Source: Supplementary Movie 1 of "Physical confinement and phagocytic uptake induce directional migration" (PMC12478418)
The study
The authors use the murine microglia-like cell line BV-2 to compare phagocytosis of IgG-coated beads and cell migration in cells in open media and in cells confined under a layer of soft agarose.

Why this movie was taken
It is the basic comparison of the two settings, with no inhibitor label in the frames. Left panel, "Media": unconfined cells. Right panel, "Confined": cells under 1% agarose. Both are on glass coated with fibronectin. Grey is relief-contrast transmitted light (20x air objective), showing cells and 2 µm beads. Beads are opsonized with pHrodo-labelled mouse IgG; red is pHrodo, which fluoresces in acidic compartments such as the phagolysosome and so reports internalized beads. Beads injected under agarose disperse less evenly, so bead density can vary between fields. Images were taken every 10 min for 8 h; no clock is printed. Scale bar 50 µm.

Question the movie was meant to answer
How do cells take up beads and move over 8 h in each setting, and is there any relation between a cell's uptake and its movement?

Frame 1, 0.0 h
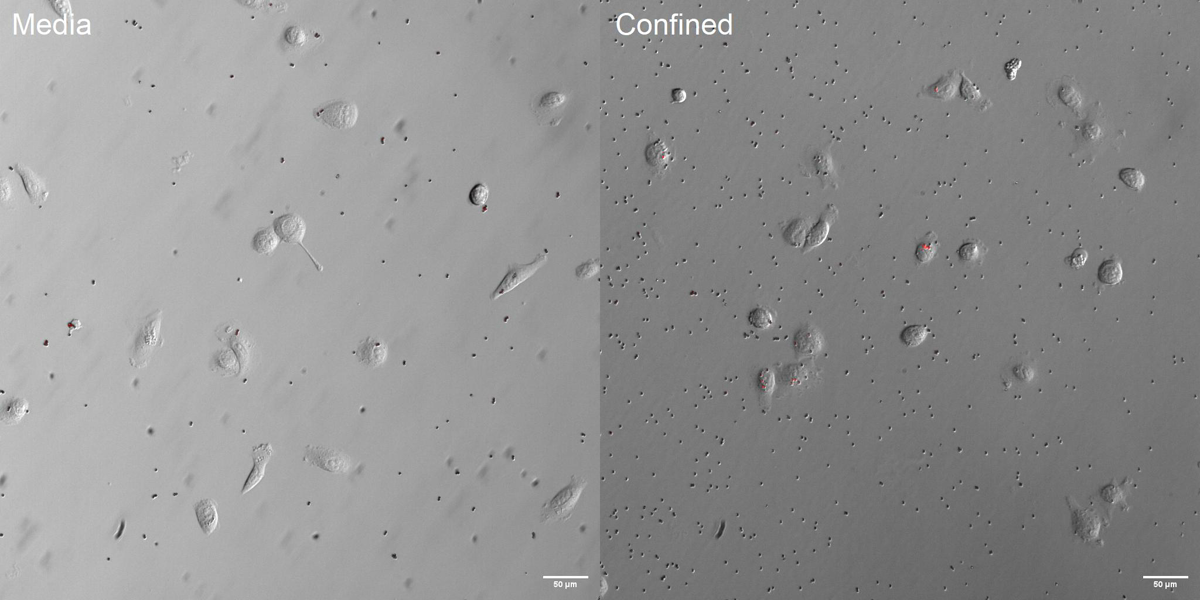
BV-2 cells are microglia-like phagocytes, and here they have two jobs that draw on the same actin machinery: crawling over fibronectin and engulfing IgG-coated beads. In phagocytes generally, Fcγ receptors bind the IgG and trigger actin-driven membrane to wrap the bead. The resulting phagosome then fuses with lysosomes and acidifies, so strong pHrodo reports a bead that is already inside and maturing, lagging behind capture itself. The experiment asks whether a soft agarose roof, which presses cells toward the substrate, changes uptake, migration or the link between them.

At the start, the unconfined cells are a mix of rounded, teardrop and spindle shapes, including one with a long thin process, and only a few carry beads. Several free beads also show faint pHrodo, probably its weak fluorescence at neutral pH, so a dim signal alone does not prove ingestion. Under agarose, many cells are rounded with a thin, irregular skirt of spread membrane; one holds a bright pHrodo spot and about four hold dim ones, so uptake and acidification probably began before imaging. These cells also sit among three to four times as many beads, though the beads thin out more than twofold across the confined field, while some beads in media still float out of focus above the glass. Encounter rate may therefore differ between settings, and between confined cells, regardless of confinement. One frame cannot show who is migrating.

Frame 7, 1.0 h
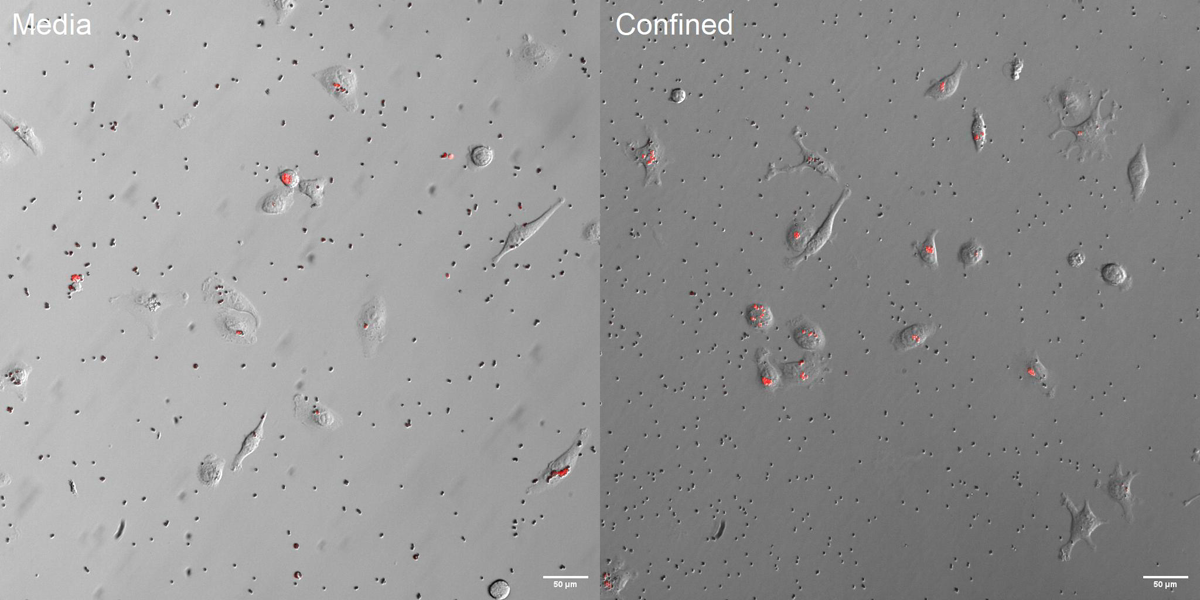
Bound beads are now becoming acidified phagosomes in both settings. The lag shows in an unconfined spindle cell at the lower right: it carries mostly dark beads by 0.2 h, but pHrodo becomes strong only around 0.8 to 1.0 h, consistent with capture preceding lysosomal fusion. Under agarose, pHrodo brightens in many cells, often gathering into clumps, probably as phagosomes are carried inward. Its total rises faster there at first, as expected where beads are denser.

Confined cells also change shape: several rounded ones become spindle-like or branched, so the roof permits protrusion. One of the upper pair travels about 50 µm, yet most cells, loaded or not, shift little, so no uptake–movement link is evident. The unconfined cells all shift together by about 45 µm between the first two images; that is the field moving, not migration.

In media, the cell with the long process retracts it, rounds up and becomes two cells by 0.7 h, probably by mitosis; one apparent daughter turns strongly pHrodo-positive while the other respreads. Beads keep settling onto the glass, narrowing the initial difference in bead supply. Bright signal on a small, possibly dead, cell fragment warns against counting every bright spot as uptake.

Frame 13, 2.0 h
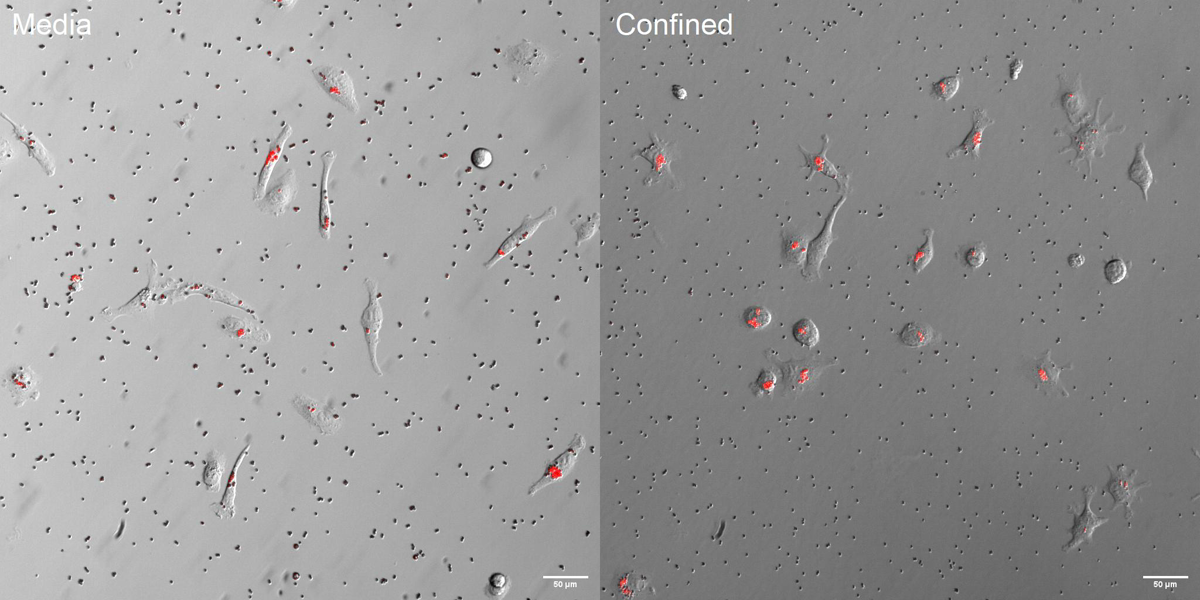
In media, cell motility is now feeding phagocytosis. The branched neighbour of the heavily loaded, probable post-mitotic cell stretches into a spindle. Its leading end reaches a small bead clump at about 1.7 h, and strong pHrodo sits inside that end by 2.0 h. That clump was already faintly fluorescent, so the brightening, rather than the first signal, suggests acidification, here within about 20 min of contact. The spindle at lower centre also gathers dark beads before showing pHrodo.

The loaded cell itself respreads and elongates, so its cargo does not block polarization. Nearby, a bead-carrying cell extends a process and touches a flat neighbour.

Under agarose, cells protrude and retract repeatedly but mostly stay near where they were: one lengthens at 1.2 h, shortens, then branches. Their pHrodo becomes brighter and more clustered, consistent with further phagosome maturation, although new uptake may contribute. Both low- and high-signal confined cells remain local, so no clear uptake–movement link has emerged yet.

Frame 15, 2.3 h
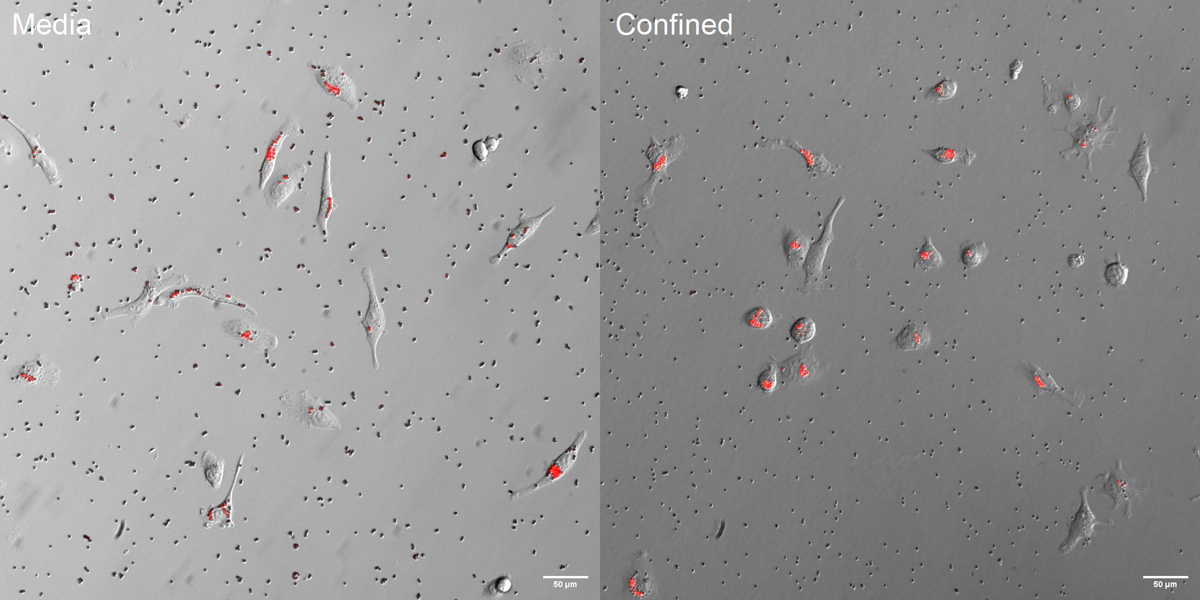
Engulfed beads are now maturing and being repositioned while their hosts stay motile. In media, the curved cell that held mostly dim beads at 2.0 h has much stronger pHrodo, concentrated toward its contact with the branched neighbour, consistent with acidification. In the spindle that took beads at its leading end, the cargo shifts roughly 15–20 µm toward the cell's middle while both cell ends change little. That favours transport within the cell, probably dynein-driven along microtubules, over simple carriage by migration. The lower-centre cell shifts its body and beads into a broad end, leaving a thin tail.

Under agarose, the upper cell and the long spindle break contact, and the upper one then elongates. A pHrodo-loaded cell near the top moves about 30–40 µm in 20 min, so neither confinement nor cargo prevents displacement. Rounded loaded cells stay put, leaving the uptake–movement relation unresolved.

In media, the refractile round cell, a smooth sphere at 2.0–2.2 h, becomes two touching lobes by 2.3 h. That sequence favours mitosis over blebbing, in a cell that carries almost no pHrodo.

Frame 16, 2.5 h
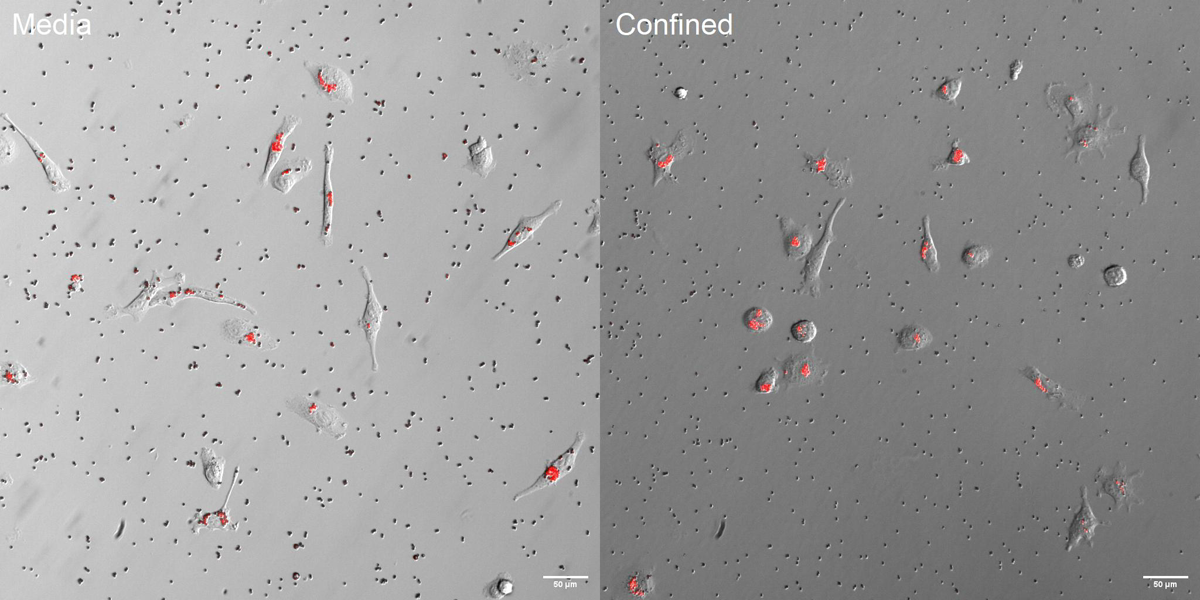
Phagocytes in both settings keep reshaping while carrying their cargo. In media, the flat cell near the centre held a few dim or dark beads at 2.3 h and now has a brighter, tighter pHrodo cluster, suggesting acidification and gathering of phagosomes. It pushes a broad lobe to the side away from that cluster, so phagosome maturation and protrusion proceed together. The upright, loaded spindle above lengthens, with weakly fluorescent beads in its lower end, probably recent captures. The lower-centre cell widens its bead-filled end while keeping its thin tail.

The two-lobed, nearly bead-free cell is now spreading, which argues against death and fits daughters re-adhering, although the border between them is hard to see.

Under agarose, one loaded cell draws in its long extension and shifts its cargo about 15 µm, consistent with rear retraction. Another elongates from a compact shape almost in place, and a weakly loaded one spreads a fan-like edge. The rounded loaded cells stay put. Shape change therefore need not mean migration, and cargo alone does not predict movement here.

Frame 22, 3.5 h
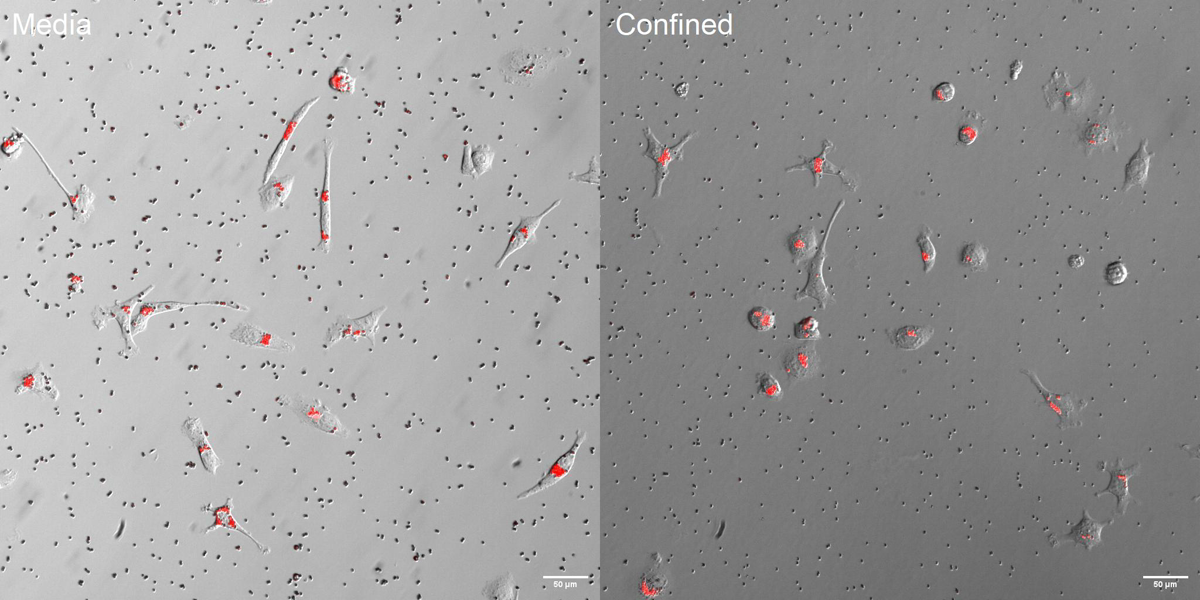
Migration and phagosome maturation now run side by side in media. The spindle near the left edge pushes a broad front forward about 35 µm while its body and beads advance about 50–60 µm, stretching the slow-to-release rear into a thin tether that reaches a rounding neighbour. The lower-centre cell withdraws its old tail, brightens in pHrodo and grows a new one elsewhere, consistent with repolarization while its phagosomes acidify. In the upright spindle, beads in the lower end become strongly fluorescent there, supporting recent capture and showing that acidification need not await transport to the middle. The most heavily loaded spindle barely moves, while a flat, loaded cell near the top rounds up, perhaps for mitosis. The earlier two-lobed cell has resolved into two bodies side by side with almost no pHrodo, which supports division. Settling has now brought unconfined cells at least as many beads as confined ones.

Under agarose, several loaded cells grow branches almost in place. One moves back and forth, ending only about 25 µm from its start, so net displacement understates its motility. A rounded, loaded cell becomes a smooth, refractile sphere by 3.0 h and is covered in blebs at 3.3 h. Dividing cells elsewhere release pressure through polar blebs (PMC7423972), so division is at least as likely as death. Loaded cells still range from mobile to stationary, leaving the uptake–movement link unresolved.

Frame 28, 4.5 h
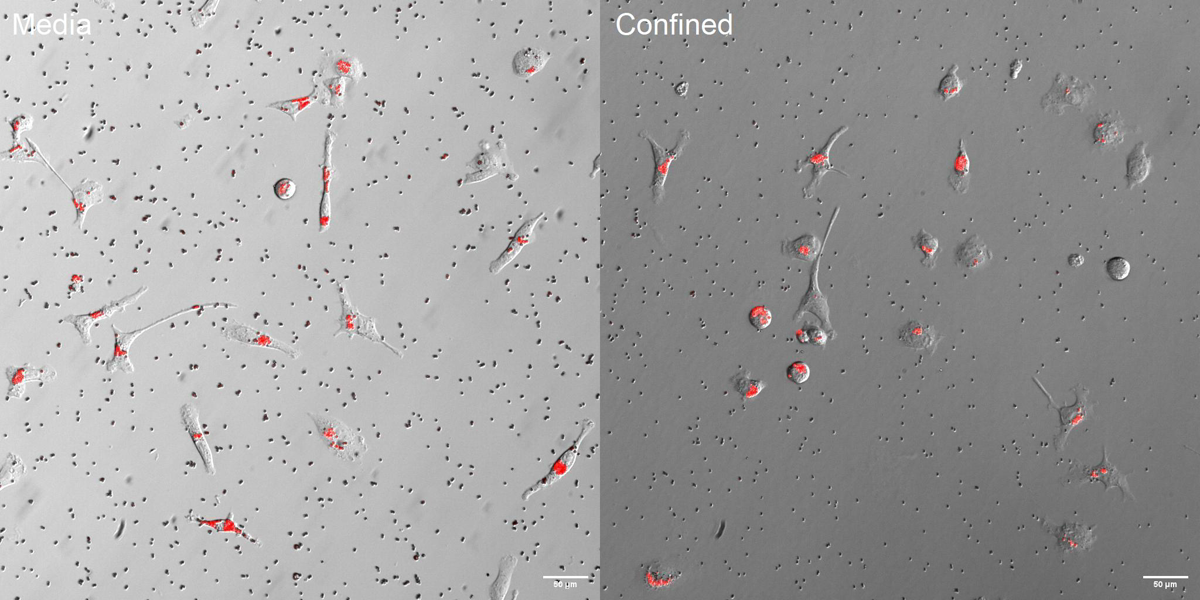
Several phagocytes pass through a rounded state, and cargo prevents neither rounding nor respreading. In media, the rounded, loaded cell near the top becomes two-lobed by 3.7 h and then spreads as two bodies, both containing pHrodo, probably a division that shared its phagosomes. The rounded cell beside the left spindle's tether likewise becomes two loaded bodies. The long spindle below the top pair rounds by 3.8 h but regrows branches within 20 min, so rounding alone does not indicate mitosis. The flat, loaded cell beside that spindle also rounds and is still an undivided sphere.

The touching branched and long-tailed cells separate. The latter's body advances roughly 50 µm while pHrodo-positive beads stay far out in its stretched tail, so not all cargo travels with the body. The left spindle stalls, its tether still attached.

Under agarose, a rounded, loaded cell near the top becomes a spindle and shifts about 35 µm. The blebbing cell resolves by 3.8–4.0 h into two compact bodies, both with pHrodo, which favours division over death. The long spindle's broad end presses against them, but neither is seen to be engulfed. The flat cell beside them rounds by 4.3 h. The uptake–movement link remains unresolved.

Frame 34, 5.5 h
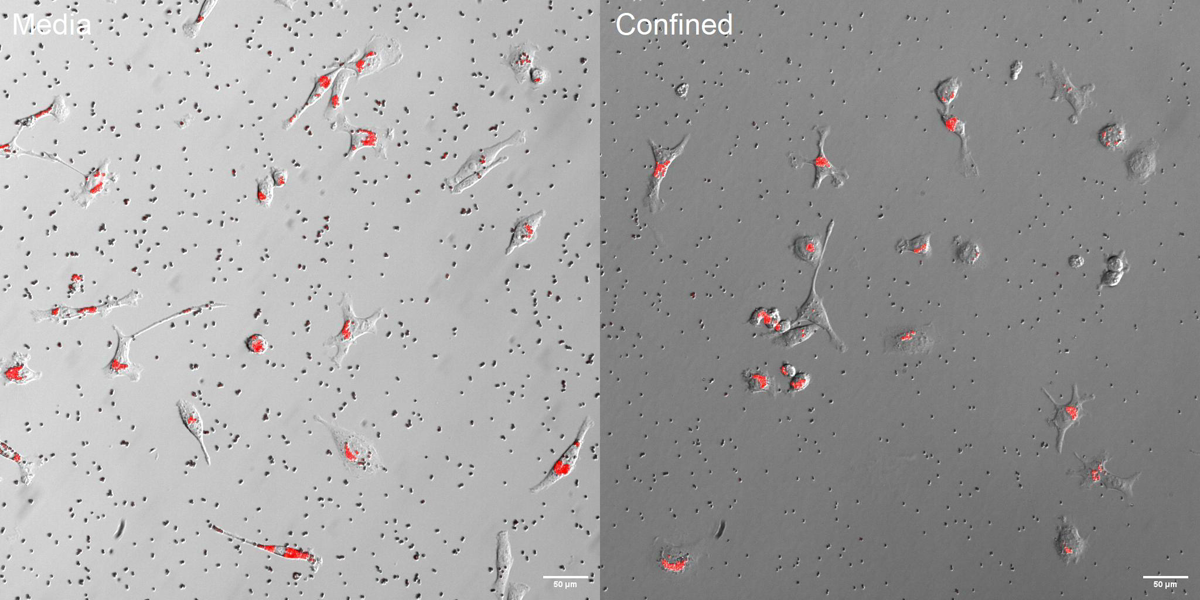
Probable divisions now share phagosomes between daughters in both settings, while loaded cells still migrate. In media, the long-rounded, loaded cell becomes lobed and by 5.5 h consists of two bodies, both with pHrodo; they are briefly joined by a thin strand, favouring division. A flat cell near the upper right rounds at 4.7 h and also becomes two pHrodo-containing bodies by 5.0 h. Another loaded spindle rounds by 5.3 h, its fate open. The upright spindle collapses to a compact body within 10 min, gathering its cargo, then regrows protrusions, as expected for rapid adhesion release and actomyosin contraction.

The heavily loaded lower-centre cell advances about 80 µm and draws out a long tail, whereas the similarly loaded spindle at the right edge hardly moves. The long-tailed cell keeps beads in its tail but stalls.

Under agarose, a loaded cell moves about 45 µm to touch its neighbour, while most others reshape in place. Three round cells, two loaded and one without visible pHrodo, bleb violently at 4.8–5.2 h. The unloaded one and one loaded one are already two bodies, favouring division; the most heavily loaded is still a multipart cluster. Beside the long spindle, one of the two earlier bodies spreads flat while the other stays compact, as living daughters would. Load still does not predict movement.

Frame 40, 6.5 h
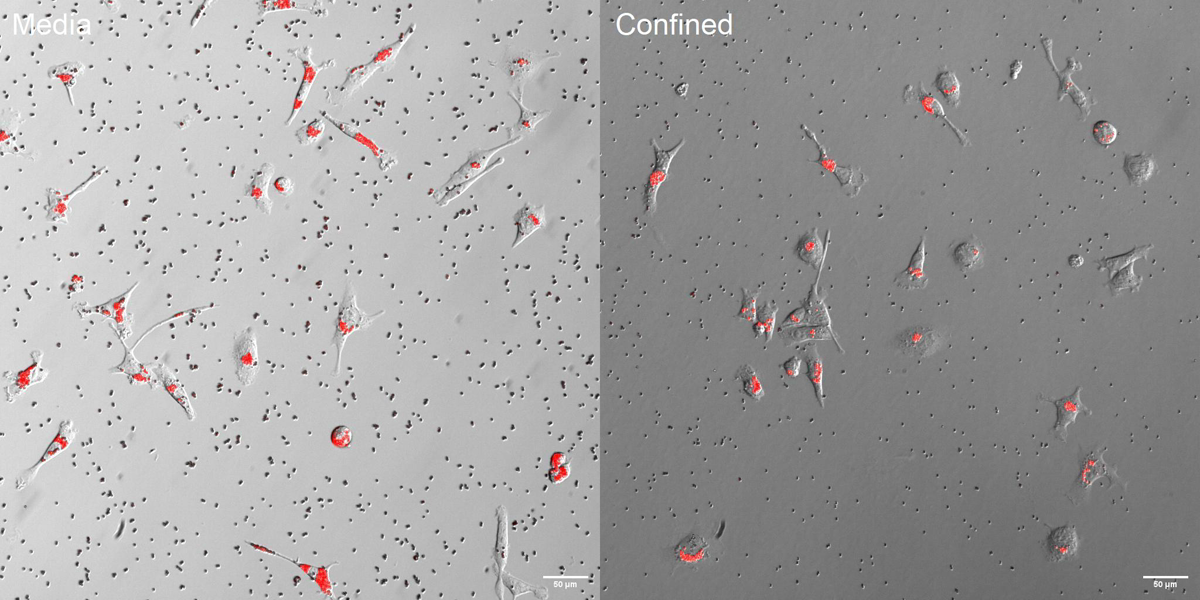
Cell-cycle state is now affecting movement as well as load. In media, the heavily loaded, nearly stationary spindle at the right edge rounds by 6.0 h, and its pHrodo then splits into two clusters, one in each of two lobes by 6.5 h. Division is likely, with phagosomes shared out. The spindle that had rounded at 5.3 h instead respreads as one cell, while another loaded cell rounds at 6.5 h, fate open. The heavily loaded, tailed cell advances about 45 µm, its tail tip following.

Under agarose, the blebbing cells have become separate, spreading cells, favouring division over death, and the pair without visible pHrodo shows that load is not needed for it. The most heavily loaded round cell leaves two spreading cells and a third, small round body, all with pHrodo. Multi-daughter division is known in squeezed cells (PMC3382600), but a shed fragment would look similar.

The most persistent confined traveller is a loaded cell near the lower-left corner: it has crept about 70 µm since 2.5 h with a crescent of bright phagosomes at its rear and dark beads collecting toward its front, so it probably feeds as it moves. Another loaded cell withdraws from its neighbour, keeps a thin link, then returns and reverses its tail. A third stretches, stringing its phagosomes along its axis at 6.2 h, and regathers them almost in place. Load still does not predict movement.

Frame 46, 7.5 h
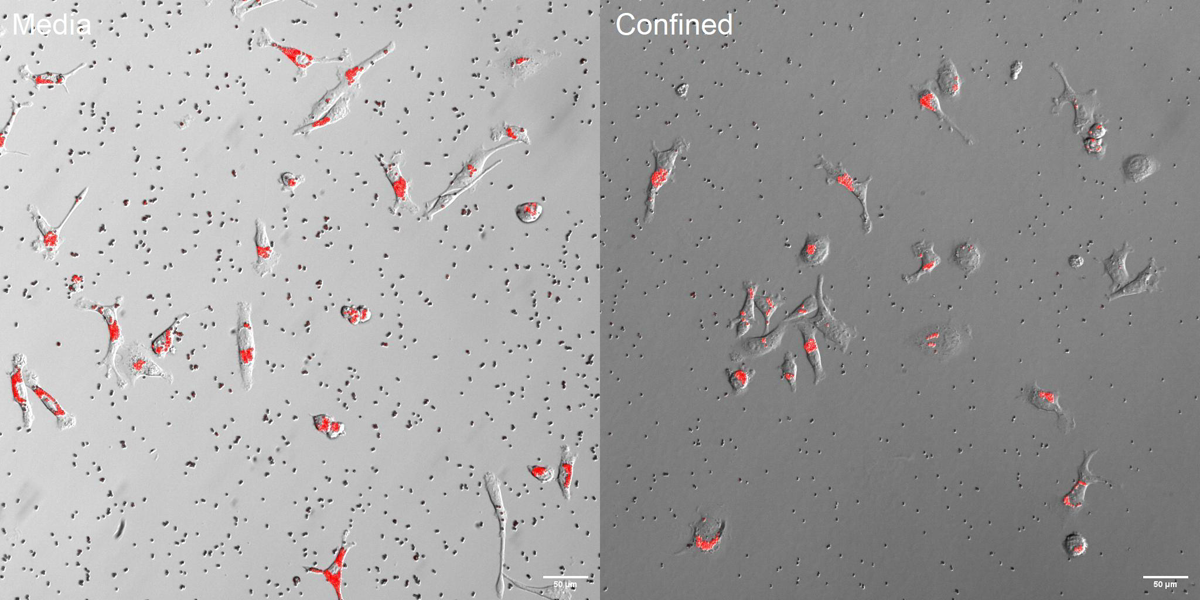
Mitosis now accounts for much of the rounding, and in media it halts movement and redistributes cargo. The right-edge pair separates; both daughters hold pHrodo and one becomes a spindle, which settles that division. A process-bearing cell rounds by 7.0 h and has two pHrodo-positive lobes by 7.5 h, and the loaded cell that rounded at 6.5 h also becomes two-lobed. Both are probably dividing, so load per cell can fall without any change in uptake. Meanwhile, the cell with the curved, bead-filled tail appears to recoil: its body moves back about 35 µm along the tail as the tip shortens by a similar distance, so body and tail beads meet and the front is given up. A loaded spindle moves about 65 µm toward a neighbour.

Under agarose, a weakly loaded round cell blebs at 6.8–7.0 h, then forms two bodies, again favouring division over death. The strongly loaded upper cell travels about 60 µm away from its neighbour by 7.0–7.2 h and returns by 7.5 h, swapping front and rear: real motility with almost no net displacement. The corner cell, by contrast, keeps its direction and adds about 20 µm. Weakly and heavily loaded rounded cells alike stay local, so load still does not predict movement.

